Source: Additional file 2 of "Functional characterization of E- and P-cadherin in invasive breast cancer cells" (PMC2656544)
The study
The authors stably transfect the invasive human breast cancer line MDA-MB-231, which lacks classical cadherins, with dexamethasone-inducible E-cadherin, P-cadherin or empty vector, and compare cell shape, aggregation, migration, invasion and gene expression.

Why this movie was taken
It is the E-cadherin condition (label 231_E-Cadh) of an in vitro wound healing assay; companion movies show empty-vector control and P-cadherin cells. For this assay, cells were grown with 10 nM dexamethasone for 48 h to confluence, then the monolayer was scratched with a 20 µl pipette tip. It is a single greyscale panel filmed by videomicroscopy on a Leica confocal microscope; there is no fluorescent marker, so E-cadherin itself is not visible. Red dashed lines in the first frame run along the two sides of the cell-free gap. The printed clock runs from 0 to 48,600 s (13.5 h); it starts in Ks (thousands of seconds) and is in s at the end. No scale bar is given.

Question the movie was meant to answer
How do cells expressing E-cadherin move, individually or relative to their neighbours, after the monolayer is scratched, and how does the gap change over time?

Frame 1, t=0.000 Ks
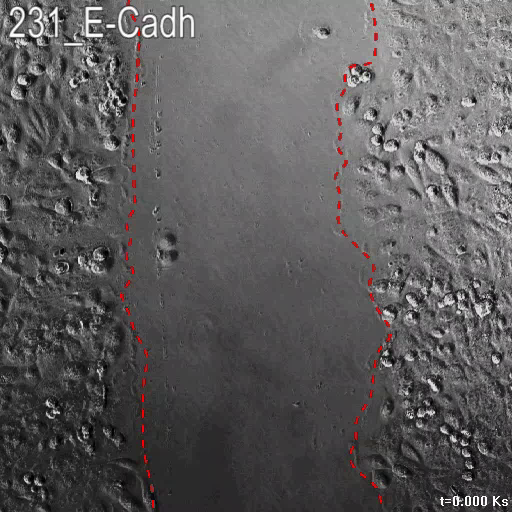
Two sheets of MDA-MB-231 breast cancer cells face each other across a strip the pipette tip has just stripped bare, so cells along both margins have lost their neighbours on one side. The parent line lacks classical cadherins and generally migrates as loosely coupled, mesenchymal-like cells. Here dexamethasone should have induced E-cadherin, which binds E-cadherin on adjacent cells and, through catenins, links their junctions to actin. Free space normally prompts edge cells to extend Rac- and Arp2/3-driven lamellipodia and pull forward on integrin adhesions. The test is whether E-cadherin makes followers move with those leaders as a sheet, or whether cells still break away singly.

At time zero the wound is open and closure has not visibly begun: the dashed outlines follow a fairly straight margin on one side and a scalloped one on the other, with no broad protrusions evident beyond them. Behind the edges, flat polygonal and spindle-shaped cells lie closely packed, but contact alone does not prove working junctions. Many rounded, refractile cells, single or clustered, sit on the sheets; they may be dividing, loosely attached or dying. The few isolated bodies in the gap could be scratch leftovers or surviving cells; the blurred pair among them lies slightly out of focus, and one frame cannot show whether it is attached.

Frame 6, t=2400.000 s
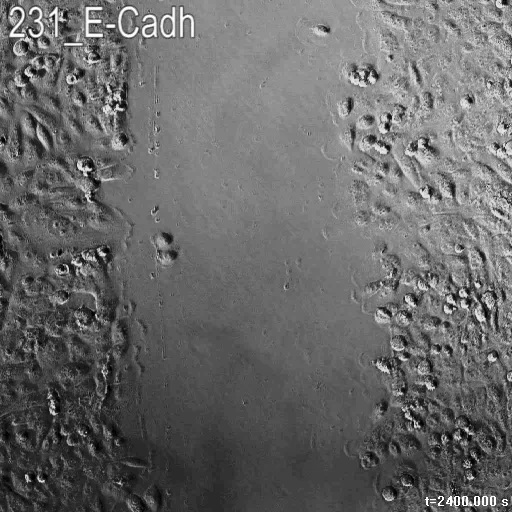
Edge cells are now responding to the free space mainly by building protrusions, with little net travel. Within 40 minutes, thin, scalloped lamellipodia have spread from cells along both margins. This fits actin polymerising against the front membrane while new adhesions form beneath it, but cell bodies have mostly stayed behind, so the gap is only about 5% narrower.

The response is patchy. On the straighter margin, two fan-shaped cells push forward while the edge between them pulls back into a notch. Actomyosin tension or weak coupling between neighbours could explain this; the notch shows that this stretch isn't yet advancing evenly, but doesn't reveal whether E-cadherin junctions have failed. No cell has clearly broken away from either sheet.

The isolated cell in the gap now shows a thin fringe that suggests it is attached and spreading. The blurred pair has not moved, so it probably rests on the substrate too.

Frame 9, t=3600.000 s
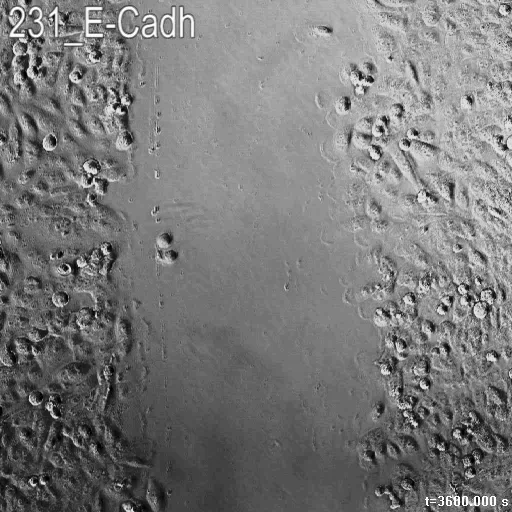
Edge cells keep extending lamellipodia, and the ragged margin now leads slightly. Several thin, curved fronts there reach farther into the gap, including a new one ahead of a cell whose body has rounded. Bodies advance much less than these fronts, so protrusion still outpaces whole-cell travel. New adhesions probably have to mature before myosin can haul the bodies forward. Neighbours protrude as separate lobes, but their bodies remain within the sheet. That fits either E-cadherin coupling or simply too little time to separate; no cell has clearly left.

Behind the margins, some cells change shape faster than the front moves. In the opposite sheet, a spindle-shaped cell became spherical within ten minutes and stayed so, which suggests mitotic rounding, though detachment is possible. The loosening of a refractile cluster near the ragged edge suggests that its cells are only weakly held together. The isolated cell in the gap has elongated but barely moved.

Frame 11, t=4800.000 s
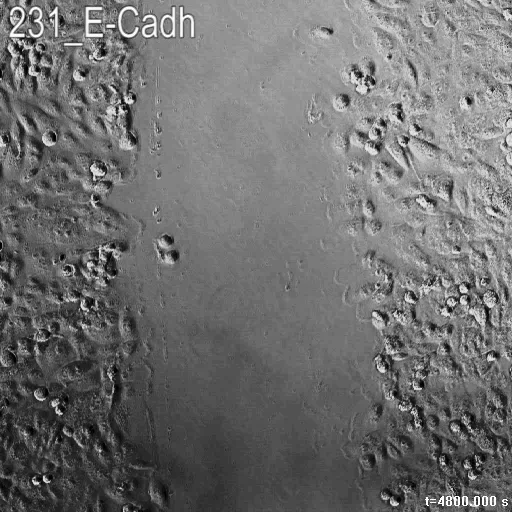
The edge cells now turn over protrusions as well as building them. A broad fan from the straighter margin pushes forward beside the persistent notch, and thin fronts farther along that margin become more continuous. On the ragged side, rounded lobes persist or enlarge in places, but the smooth lobe ahead of the rounded edge cell is gone. A crumpled patch lies near its former site: perhaps a lamellipodium that lost adhesion and folded back, though settled debris is possible. Bodies still lag, the gap narrows only slightly, and no cell clearly leaves either sheet. Neighbours protrude on separate schedules, so whatever coupling E-cadherin provides isn't synchronising their fronts.

Behind the straighter margin, one spherical cell became two adjacent, smaller round cells within ten minutes; ten minutes later neither is conspicuous. This fits cytokinesis followed by daughters flattening back into the sheet, and supports mitosis as the cause of at least some rounding. Division can add cells, but so early it can't account for the advancing fronts.

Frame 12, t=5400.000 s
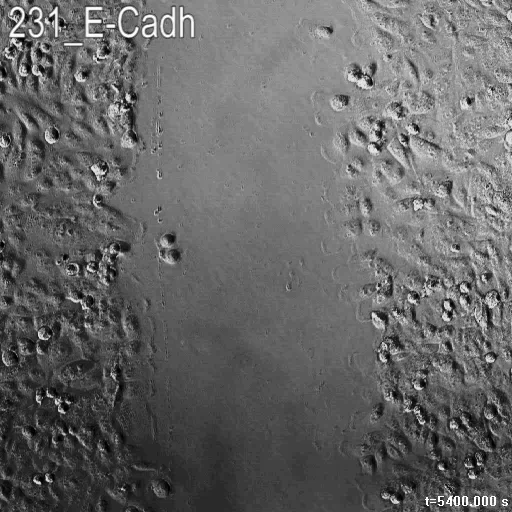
Edge cells on the ragged margin are rebuilding lost protrusions: retraction there is one phase of a repeating cycle. The rounded edge cell that had lost its smooth lobe now has a new curved front in almost the same place, where the crumpled patch had been. This favours a lamellipodium that folded back and then re-spread, rather than settled debris. Renewed actin assembly probably drove the recovery, but the cell's body has barely moved. A close neighbour has also extended a broad lobe, while other lobes nearby have shifted only slightly.

On the straighter margin, the notch and the fan beside it persist with little net gain, yet bodies behind that margin have begun to creep gapward, by about a third of a rounded cell's diameter over the last half hour. Near one end of that margin, an elongated edge cell has rounded up, perhaps entering mitosis or losing adhesion.

Refractile clusters on both sheets rearrange within ten minutes, consistent with weak attachment. Edge bodies still stay with their sheets, so the gap narrows very little, and E-cadherin's contribution remains untested by any clear separation.

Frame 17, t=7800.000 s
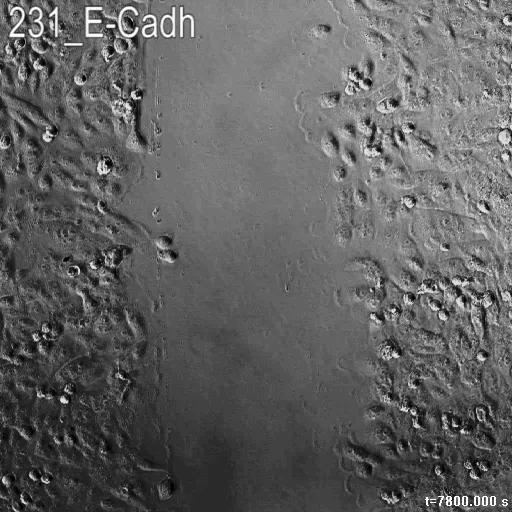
Some edge cells have moved from protruding to travelling. Along one stretch of the ragged margin, several neighbouring bodies shift toward the gap behind a scalloped, nearly continuous front that spans more than one cell. New adhesions probably now bear enough myosin-driven traction to pull these bodies forward. They advance in the same direction but change their spacing, so they move as a loose group. This fits E-cadherin holding flexible contacts, although shared free space alone could also orient them.

On the straighter margin, a cell beside the notch stretches into a long spindle that reaches the stationary pair in the gap, while its rear appears to stay in the sheet. A rounded edge cell farther along has become triangular again. Near the other end, the recently rounded cell has become angular without visibly dividing, which makes mitosis less likely there and favours temporary loss of adhesion.

The gap narrows modestly and unevenly, and no cell clearly breaks away.

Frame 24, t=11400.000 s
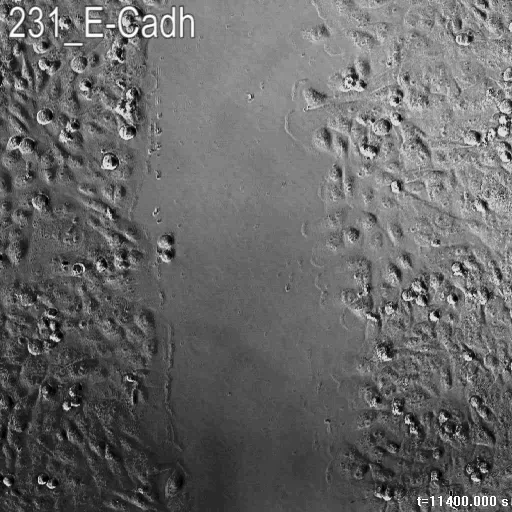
Travelling has become the pattern along more of the ragged margin, where several edge cells carry their bodies forward behind broad lamellipodia. In the leading group, the front and the nuclei-bearing bodies advance together over the hour, while neighbours shift at unequal rates. This suggests that traction from adhesions now keeps pace with actin-driven protrusion. One leader lies beside a long, thin process reaching back into the sheet: probably a stretched tail or a neighbour's extension, and so a possible tether. The advancing sheet has also reached the isolated gap cell, which has flattened.

The straighter margin travels as well: its edge bodies creep gapward about as far as the ragged side's, nearly half a rounded cell's diameter in the hour, while its outline evens out. The spindle no longer spans to the stationary pair, the notch is shallower, and a thin, nearly continuous front lines the lower stretch. The earlier notch therefore looks like a transient delay rather than lasting junction failure. A triangular edge cell there has rounded, either for mitosis or through lost adhesion.

The gap narrows modestly, and no cell clearly leaves. That fits E-cadherin coupling but doesn't prove it.

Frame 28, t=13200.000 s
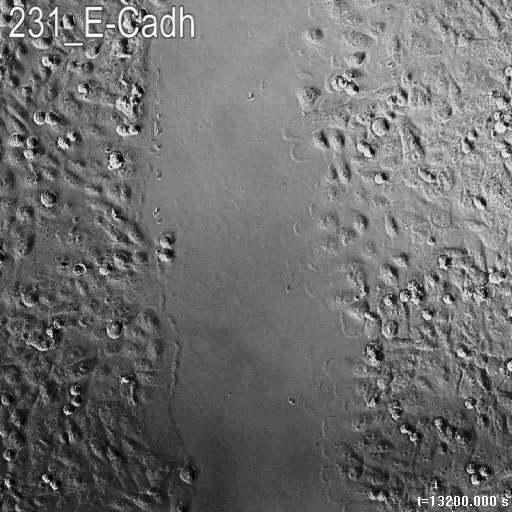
Proliferation and migration now run side by side. Within ten minutes, two spherical cells in the straighter sheet, one close to its margin, each become a touching pair of smaller round cells. This fits cytokinesis and strengthens mitosis as a cause of rounding, although the daughters have not visibly flattened 20 minutes later. Not all round cells are in mitosis, however: a refractile cell near that margin has been round since the scratch, rides gapward with the sheet and only turns rough-surfaced now. More than three hours of rounding suggests that it is loosely attached or unhealthy rather than dividing.

The ragged margin redistributes its protrusions. The leader loses its broad lamellipodium while its body holds ground, and the long process behind it persists. Neighbouring cells extend separate curved lobes just beside it, and new lobes spread along the lower stretch, so leadership is shared and shifting.

Near the lower end of the straighter margin, a flattened edge cell rounds up and shifts slightly gapward, possibly through weakened adhesion or mitotic entry. The gap narrows by roughly a tenth in this half hour. Edge cells still stay with their sheets, consistent with flexible cohesion but not specific to E-cadherin.

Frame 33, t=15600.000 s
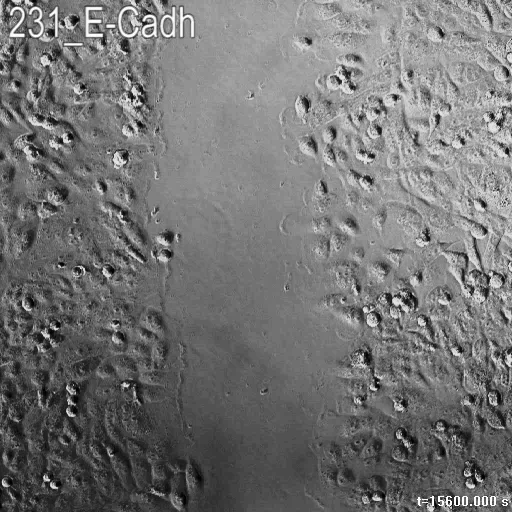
The ragged margin keeps travelling, but the sheet behind it is loosening. The upper edge bodies advance modestly, and the front extends new broad lobes, including one beside the former leader, whose body narrows. Other lobes lower down withdraw. Farther back, a compact group opens up: one rounded cell moves out of it, its neighbours become triangular or spindle-shaped with taut processes, and clear spaces appear between them while other round cells clump. Migration probably spreads cells faster than spreading or division fills the space. The processes may be junctions under tension or tails left by separating cells, so any E-cadherin cohesion looks local and flexible.

A large smooth round cell in this sheet elongates into two smaller bodies that move apart, consistent with division. One earlier daughter pair in the opposite sheet is flattening, strengthening the mitotic reading; the other stays rounded. Near the lower end of the straighter margin, the rounded edge cell elongates again without clearly dividing, favouring temporary loss of adhesion. Closure remains slow, and no cell clearly escapes into the gap.

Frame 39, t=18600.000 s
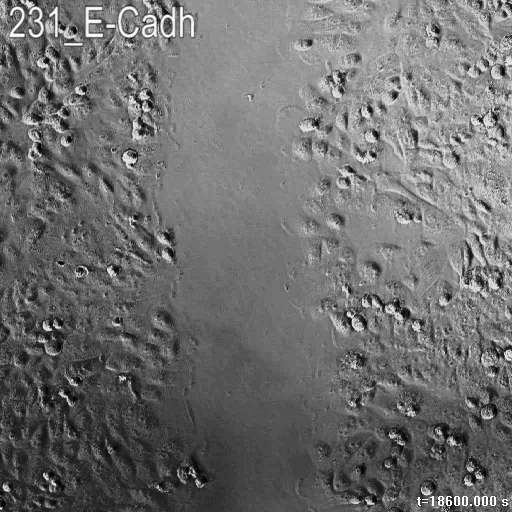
Both sheets now translate. The straighter one keeps up its slow creep: edge bodies and the refractile clusters near them shift gapward by similar amounts, a little under half a rounded cell's diameter per hour, while cells farther back move much less. Debris in the gap stays put, so the travel is real. That gradient suggests front-row traction draws in followers, through junctions or into freed space. The front has also enveloped the formerly isolated pair.

The ragged margin goes somewhat faster, and several bodies below the former leader advance together behind persistent lobes. The leader itself rounds and stops leading, and the long process behind it fades from view. If it was a tether, losing it freed no cell: the leader remains among its neighbours.

In the loosened region behind, the triangular cell narrows into a spindle, and a very thin striated area appears beside it. This is probably a spreading lamella with stress fibres, though retraction fibres are possible. Nearby round cells string out into a row. Edge cells low on the straighter margin round into a small cluster, by division or lost adhesion. Closure remains slow, without clear single-cell escape.

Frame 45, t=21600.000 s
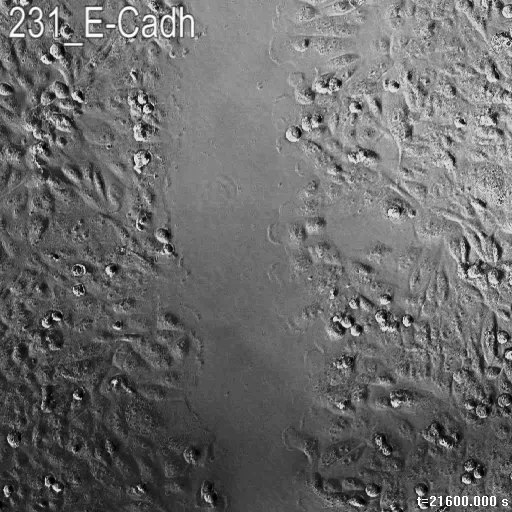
The front rows keep translating, now most clearly on the ragged side. A neighbouring edge pair midway along it advances together behind a forward lobe, nearly keeping its spacing, as expected for shared traction or flexible cohesion. Near the lower end, a broad new lamellipodium reaches well into the gap, while the straighter sheet's lower front also advances, so the gap narrows most there. Farther up the ragged margin, an edge cell rounds into a refractile sphere at the very front. It might be entering mitosis or losing adhesion, but it stays beside its neighbours.

In the loosened region, several lance-shaped cells emerge within the striated fan, aligned along it. At least some striations are therefore probably the elongated cells' borders or processes, which weakens the stress-fibre reading. These cells may be crawling into the thinly covered space, which remains open.

The small cluster low on the straighter margin separates into two bodies: daughters drifting apart, or weakly attached neighbours. No cell clearly escapes, though E-cadherin's role is still unproven.

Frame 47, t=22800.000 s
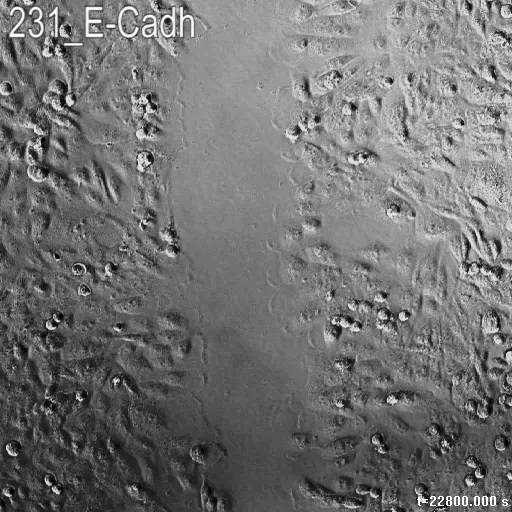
Edge cells are cycling between protruding and hauling their bodies forward, with each margin at a different phase. On the straighter margin, the upper stretch extends a long, thin front that spans several cells, and a pointed fan appears near its top. Near its lower end, a rounded edge cell sends a broad lamellipodium into the gap while its body stays spherical. That cell has kept or regained adhesion and isn't detaching.

The ragged margin's leaders lose protrusions. The midway pair advances slightly, keeping its spacing, as its forward lobe withdraws. The lower leader moves its body into its former lamellipodium, briefly showing a narrow link to the cell behind, before the fan disappears. The link could be a junction or a retracting tail. The sphere at the front turns irregular without clearly dividing.

Farther back, two adjacent round cells become one angular, spreading profile, while a spindle contracts into a rounded, ridged body, probably through actomyosin tension. The gap narrows slightly, and no cell clearly escapes.

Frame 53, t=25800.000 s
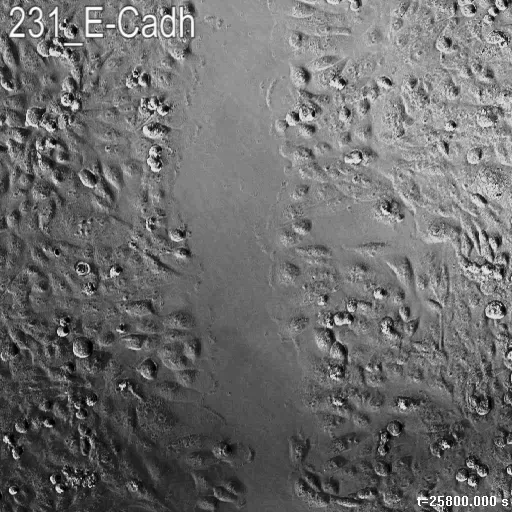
The straighter sheet now does most of the closing, led by its lower edge. The rounded cell there becomes a true leader: its body moves steadily into the space its lamellipodium occupied while a new front keeps extending ahead. This suggests continuous coupling of protrusion, adhesion and myosin pulling. Neighbours beside and behind it advance too, so it stays part of a group; E-cadherin contacts or a shared path could keep them together. The opposing lower margin barely advances, yet the gap narrows most here. Elsewhere on the straighter margin, an edge pair and the refractile clusters move gapward together, while ragged-side bodies gain modestly behind shifting lobes.

Within the straighter sheet, one cell rounds within ten minutes and remains a smooth sphere, probably in mitosis. Another spot becomes a patch of small refractile bodies, probably apoptotic blebbing. In the opposite sheet, the ridged body becomes spherical, so it has rounded fully rather than merely shortened; mitosis and lost adhesion remain equally possible. The loosened area stays open.

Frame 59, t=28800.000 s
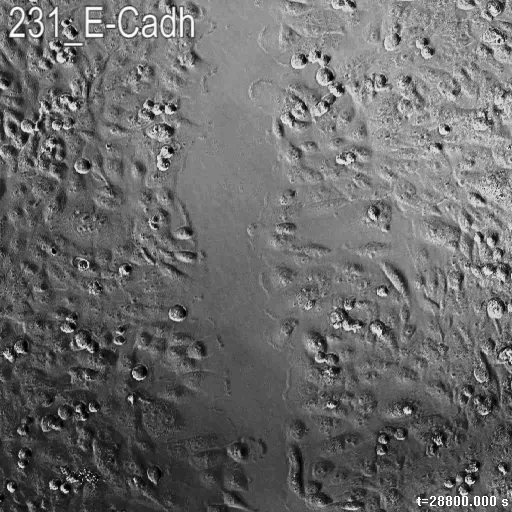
The upper ragged margin now protrudes and loosens at once. An edge lamellipodium spreads into a broad loop reaching well into the gap, while just behind it a spindle and adjacent cells round up within about 30 minutes. They form a chain of spheres, some joined by thin strands that may be retraction fibres. In the last ten minutes one of the spheres becomes a pair of smaller bodies, so at least part of this rounding is probably mitosis. Neighbours entering division nearly together may share a recent ancestor, though recoil under tension could add to the rounding. They stay clustered, so contacts may outlast the loss of spreading.

On the straighter margin, the lower leader keeps advancing behind its front and the refractile clusters follow, so the gap narrows further. Opposite it, an edge cell lies elongated along the margin rather than pushing across. Higher up, a flat edge cell abruptly becomes a sphere, plausibly entering mitosis.

Farther back, a large smooth sphere becomes irregular and branched, then two adjacent rounded bodies: irregular division is likely, but death remains possible. The suspected apoptotic patch has scattered into finer fragments, supporting that reading.

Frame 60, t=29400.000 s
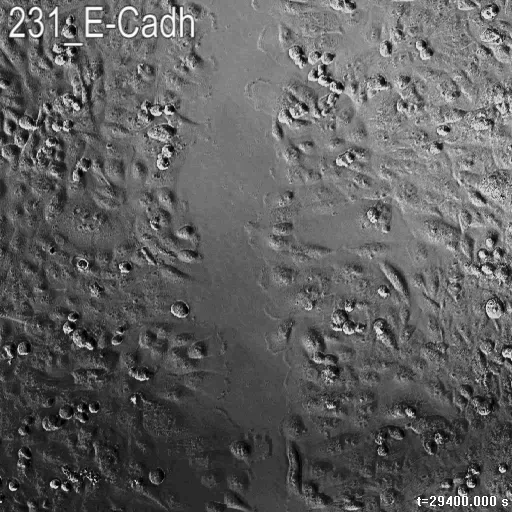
Division now accounts for several of the rounded cells. In the straighter sheet, two smooth spheres behind the margin each become a closely apposed pair of smaller bodies within ten minutes, consistent with cytokinesis. In the chain near the upper ragged margin, the largest sphere is replaced by smaller touching bodies and the end sphere becomes elongated and lobed, so division now spreads along the chain within minutes of its first pair. Its lower members instead shrink into irregular, knobbly bodies, perhaps by blebbing or continued loss of adhesion. The more recently rounded cell at the straighter edge stays spherical, so its fate is open.

Migration changes little. The upper ragged loop persists but its edge becomes crumpled, probably as the lamellipodium ruffles. The straighter margin's lower leader creeps forward behind its front, nearing the opposite sheet without clear contact. The loosened area stays open, and no cell clearly escapes.

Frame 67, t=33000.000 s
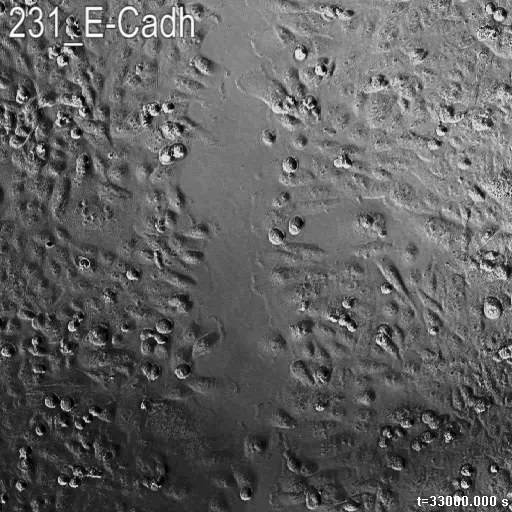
Migration continues on both margins while many edge cells pass through rounding. On the straighter side, most edge bodies and the refractile clusters shift gapward together. On the ragged side, thin lamellipodia join into a long front spanning several cells, and the upper loop becomes a broad fan anchored to the rounded cluster behind it. The lower leader closes on the opposite edge cell, but contact is still uncertain.

The sphere at the straighter edge became two-lobed within ten minutes, then its site flattened, supporting division and return to the sheet. The upper chain has largely dispersed to a few spheres, so most of that rounding was reversible, through division or regained adhesion. Elsewhere, flat edge cells round up: several on the lower straighter side, and neighbours midway along the ragged margin, perhaps mitotic. One small round cell on the upper ragged margin now sits slightly ahead of its neighbours, the nearest thing to a departure. E-cadherin may hold such cells in place, but reattachment to the substrate would look the same.

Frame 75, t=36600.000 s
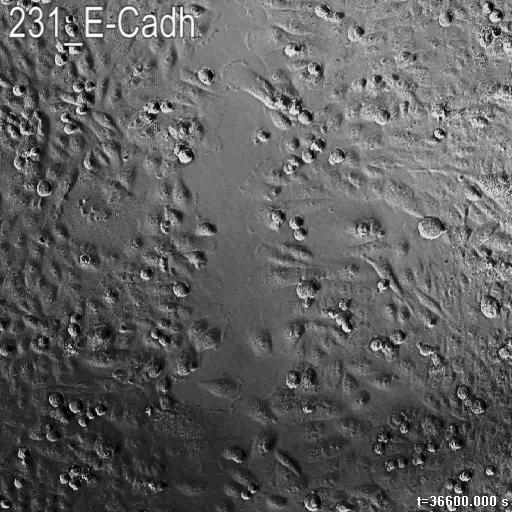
Closure has reached its first apparent bridge. Low in the wound, the straighter margin's leader comes to lie against an elongated cell of the opposite sheet, and a second straighter-side cell just above meets a broad cell spreading from that sheet. In other epithelia, such contact can damp protrusion and let cadherin junctions assemble; here overlap would look the same.

That second cell is also the nearest thing yet to a breakaway. From about 34,800 s the strip behind it looks as featureless as the open gap, and for roughly half an hour nothing visible links its rear to the sheet, until a thin tail points back by 36,600 s. A very thin lamella could still have joined them, but any E-cadherin contact here was weak or lost. A ragged-side cell higher up also moves ahead of its neighbours without clearly detaching.

Midway up the ragged margin the long front breaks into weaker lobes and bodies almost stop advancing, while two spheres there become two-lobed together and one is now a clear daughter pair. Division therefore coincides with the pause. The upper fan narrows as its cell body stretches into the former lamellipodium, still joined to the rounded cluster. Several rounded lower-edge cells flatten, while others round up, including a very large cell beside the still-open loosened area, perhaps a polyploid one entering mitosis.

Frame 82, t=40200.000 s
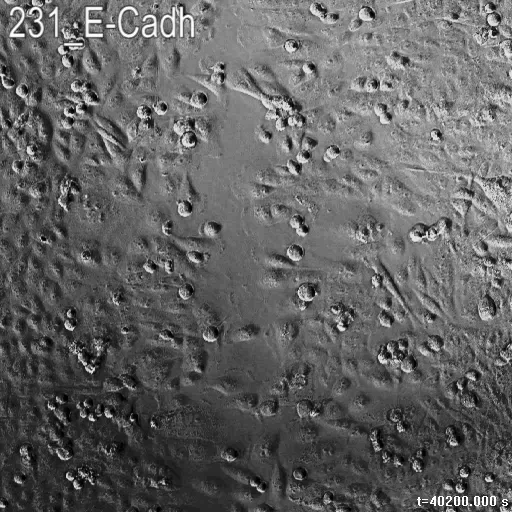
The sheets now seem to meet in a second place. Near the top, a round cell from the straighter margin shifts gapward as the ragged side's fan narrows to a point against it. On arrival the round cell becomes lobed, then two small stacked bodies, so it may have divided there, though blebbing is possible. The lower bridge persists as a chain of cells. Just above it, the ragged-side cell turns crosswise and approaches an opposing edge cell that has rounded, nearly dividing the gap. None of these contacts proves E-cadherin junctions.

Between the bridges, closure is one-sided. Ragged-side bodies stay nearly still, while the straighter side keeps creeping and the gap slowly narrows. Several edge cells on both margins are round, and rounded cells probably pull less on the substrate, but the straighter side's progress shows that rounding alone doesn't stop a margin.

The very large sphere beside the loosened area becomes a string of lobes within ten minutes, then at least three bodies. In the opposite sheet, two other large round cells likewise break into rough, lobed clusters. Irregular, perhaps multipolar, division of polyploid cells would explain this, though blebbing death remains possible.

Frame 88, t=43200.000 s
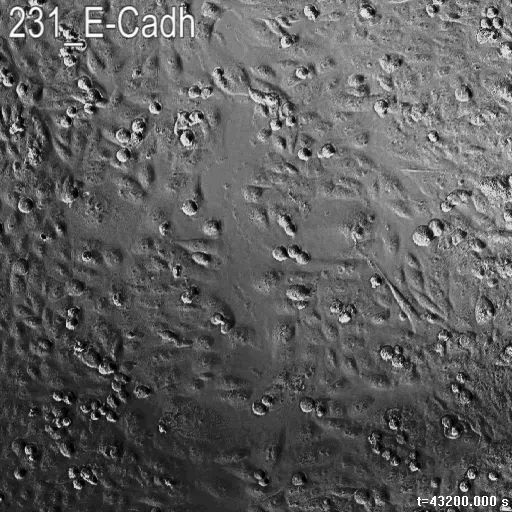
The middle of the wound closes again from both sides. A thin, wavy lamellipodium ahead of several ragged-side edge cells creeps toward the opposite margin, and bodies on both margins advance about equally, by roughly a third of a rounded cell's diameter per hour. The ragged side has thus recovered from its pause, probably as actin-driven spreading and traction resume among flat cells while rounded neighbours contribute little.

The bridges hold as cells change shape. At the upper one, the lobed cell elongates against the tapered ragged-side cell, making one continuous outline with it, and above them a broad, arched lamellipodium covers more of the gap. Lower down, the rounded straighter-edge cell becomes two bodies beside the crosswise cell, apparently forming another bridge. A rounded cell in the lowest bridge also becomes a pair. These probable divisions leave cells touching, though junctions remain unproven.

The oversized lobed cells pull together instead of fragmenting: the one beside the loosened area collapses into two unequal rounded bodies, and the rough clusters deep in the straighter sheet become larger and smoother. That argues against death and fits furrows that form and then regress. Open space remains between bridges.

